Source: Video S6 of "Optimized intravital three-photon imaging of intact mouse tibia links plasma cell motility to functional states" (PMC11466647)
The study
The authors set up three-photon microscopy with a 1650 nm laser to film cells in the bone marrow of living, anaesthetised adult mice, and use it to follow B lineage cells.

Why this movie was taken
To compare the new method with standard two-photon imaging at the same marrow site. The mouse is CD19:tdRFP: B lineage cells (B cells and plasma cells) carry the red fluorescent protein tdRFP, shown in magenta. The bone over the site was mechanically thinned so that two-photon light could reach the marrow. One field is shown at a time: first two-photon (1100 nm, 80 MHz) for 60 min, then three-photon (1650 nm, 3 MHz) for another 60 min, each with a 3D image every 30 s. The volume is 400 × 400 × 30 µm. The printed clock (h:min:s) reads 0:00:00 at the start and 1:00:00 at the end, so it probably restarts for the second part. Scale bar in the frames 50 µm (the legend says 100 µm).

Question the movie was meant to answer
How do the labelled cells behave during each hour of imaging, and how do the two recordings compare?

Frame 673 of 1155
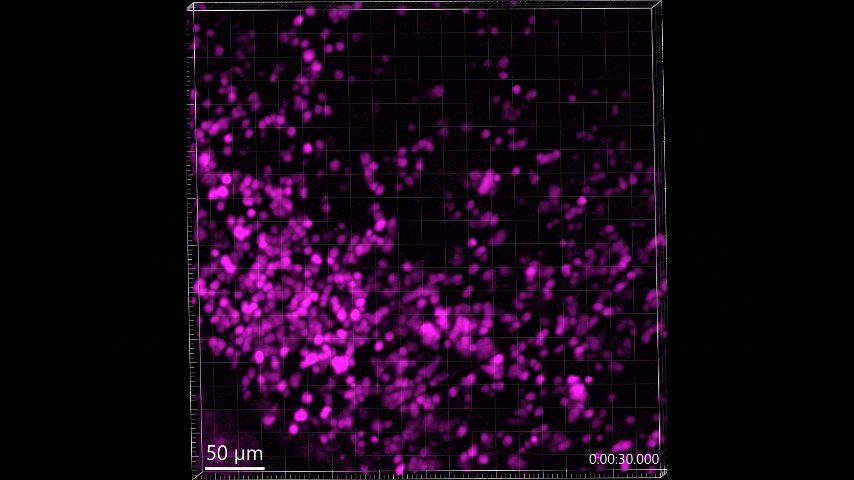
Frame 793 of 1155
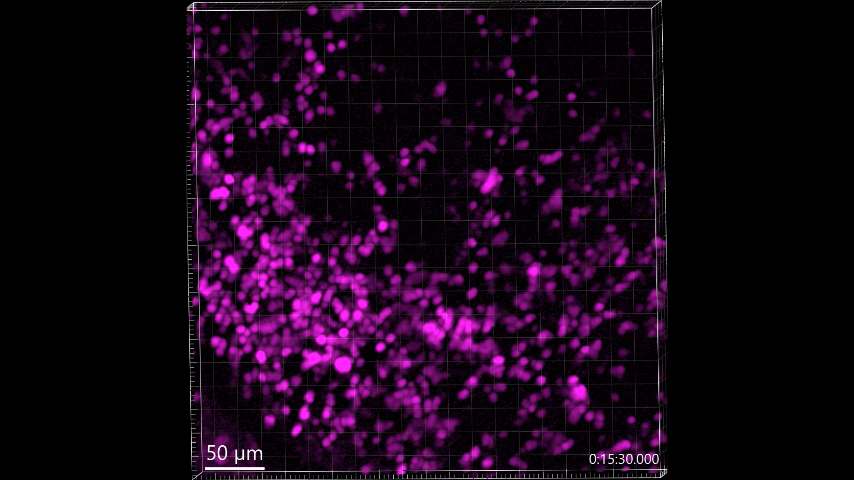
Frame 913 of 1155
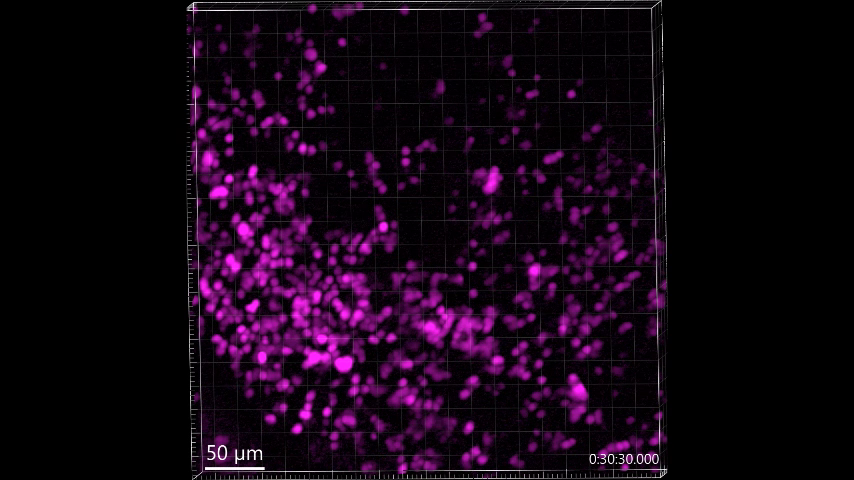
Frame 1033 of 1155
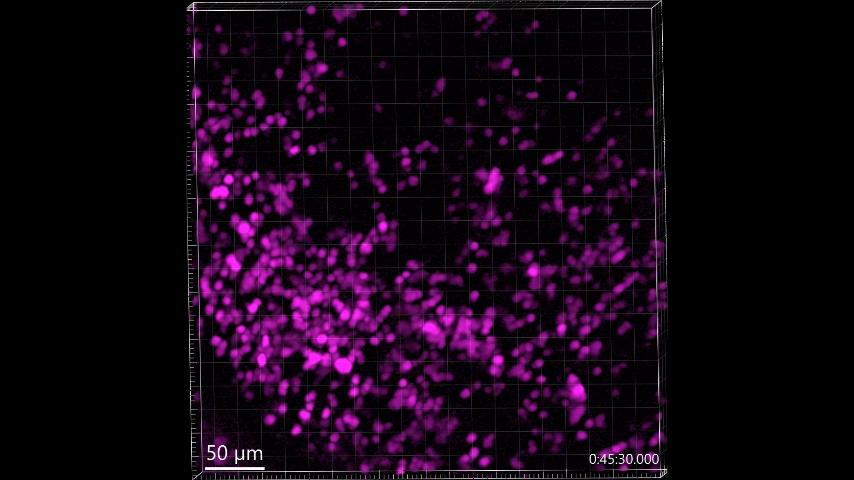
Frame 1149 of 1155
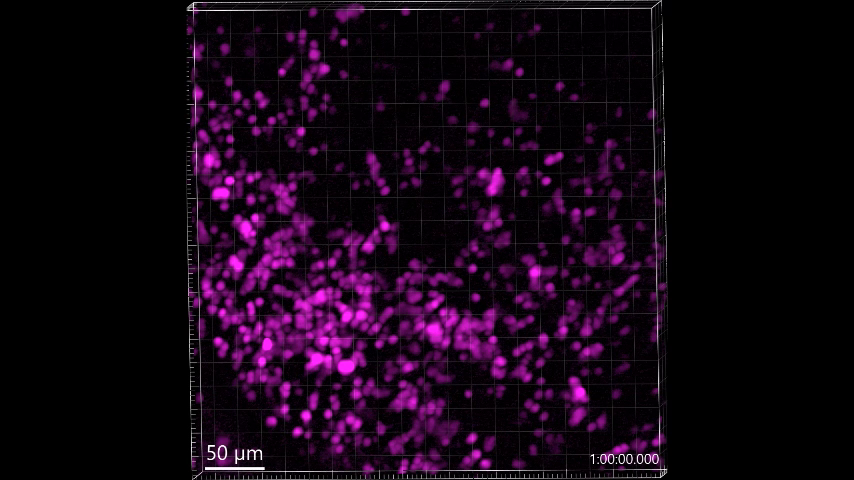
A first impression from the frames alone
Bright cells are retained equally under both methods, dim cells are not. Nearly three quarters of bright cells can be followed for the three-photon hour, with a median shift near 2 µm. Over matched half hours only about half of the dim cells can be followed under three photons, against about three quarters under two. Bright, sessile cells fit long-lived plasma cells, which are known to be less motile than other marrow plasma cells. The extra loss of dim cells could mean that a mobile small B cell pool is sampled differently, or that the second hour of imaging disturbs it. Dim cells were already harder to match after one minute, so weaker detection is a strong rival.

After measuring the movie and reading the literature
Dim-cell loss partly reflects harder detection
Dim labelled marrow cells seem to be lost more often in the three-photon recording, but the excess is confined to the early part and shrinks or vanishes when only reliably seen cells are compared, so it is better explained by visibility and early settling than by a distinct cell behaviour.

The first reader saw bright B lineage cells stay findable while dim ones were lost more often under three photons. The raw pattern is there. At 28 min, with a 3.4 um match and local drift correction, 102 of 141 dim cells were re-found in two-photon frames and 62 of 155 in the first three-photon half hour; for bright cells 120 of 141 and 113 of 155. The extra dim loss is 0.20 (CI 0.06-0.33). But bright cells are not equally retained at that point, and the looser match that makes them look equal carries about 0.4 chance matches.

Evidence against my reading comes first. When cells are required to be seen for only 30 s to 1 min, an early extra dim loss of 0.10-0.12 remains, with intervals touching zero. Pairing dim cells with two-photon cells of equal contrast and detection frequency still gives 0.40 vs 0.59 at the start, although one-minute detection stayed unequal (0.65 vs 0.77). A small real early effect is therefore open.

Evidence for it: dim cells are already missed after one minute. Among cells linked for two minutes the extra loss is 0.005 (-0.14 to 0.14; 51 of 65 dim in three-photon, 82 of 97 in two-photon). This filter passes 394 of 400 simulated walkers at the paper's mean speed, though only 83 of 400 at nearly twice that, and it would show a 20% deletion of dim cells. Noise added to two-photon frames alone loses dim and spares bright cells. From 30 min on, no filter shows an excess, and raw dim retention rises to 87 of 137. Cumulative light damage predicts the opposite.

The comparison itself is weak. The recordings show different volumes (about 38 um apart laterally; different depth boxes in Fig. 5D). The two-photon part is 30 min, as in Table S3. Brightness is a poor plasma cell label: rho with area is 0.08 and 0.43, 36-46% of bright cells are saturated, and plasma cells are 5-6% of the paper's tracks, although Blimp1-positive cells do look bright in Fig. S8c.

In intact tibia (mmc9) bright exceeds dim at five of five start times, but the middle class is not intermediate and one-minute matching is poor. No other opened movie tests the method contrast.

The nearest opened papers already report less mobile plasma cells (source) and sessile long-lived ones (eLife 2024). I conclude that detectability plus early settling is the best account (about 65%); their physical cause is untested.

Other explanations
1) A mobile small B cell pool sampled differently in 3P (about 15%): for, early residual excess, different volumes, 2006 vs 1121 B cell tracks, very fast cells would fail my filter; against, reported B cell displacement is 0.55 vs 0.52 um/min, and the excess is gone in the second half hour in the same volume.
2) Light or the second hour disturbs dim cells (about 7%): for, early excess in 3P; against, dim retention improves with exposure, 62/155 to 75/148 to 87/137, and the authors see no rise in HSP70, TUNEL, macrophages or neutrophils (Fig. 5C; that test compares irradiated with non-irradiated tissue, not motility).
3) Bright cells are, as a class, long-lived plasma cells (about 5%): for, large Blimp1-GFP cells look bright in Fig. S8c and brightness tracks area in 3P (rho 0.43); against, rho is 0.08 in 2P, 36-46% of the bright quarter is saturated, and plasma cells are 56/1177 and 136/2142 of the tracked cells, well under a quarter. No marker in this movie, and none shows longevity.
4) Photobleaching alone (about 5%): Fig. S7b shows both signals falling about 10-20% in 40 min, 3P no faster, in another recording.
Remaining 3%: other.

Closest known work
PMC11466647 (source, opened): same data; B cells more mobile than plasma cells under both methods, by volume and tracks. Left over here is only a brightness-based retention comparison, which mostly shows a measurement limit. PMC11186632 (eLife 2024, passages opened): Tomato-bright fate-labelled plasma cells move less than Tomato-dim ones at days 30 and 60; there brightness is a tamoxifen age stamp within plasma cells, here it mixes expression, depth, overlap and saturation across B lineage cells. Benet et al. 2021: known only through citations, not found in a check. PMC5760724 (not opened, abstract): tracking particles of low signal is hard, a general analogue. Nothing biological is claimed as new.

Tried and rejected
Time-reversed matching: mixed direction (mid 3P dim 0.50 forward, 0.61 reverse; second half 0.62 forward, 0.55 reverse). Dividing 28-min by 1-min matching: extra dim loss 0.21 (-0.03 to 0.44) and 0.20 (-0.01 to 0.42) at 0 and 15 min, -0.08 at 30 min; this leans against my reading for the early part but is imprecise. Following the same cells from 2P into 3P: 0.30 matched vs 0.19 background, too poor. Degrading 2P gives the right direction but overshoots (1-min dim matching 0.33-0.40, against 0.65 in real 3P). Contrast-and-frequency matching: incomplete equalisation, early deficit remains.

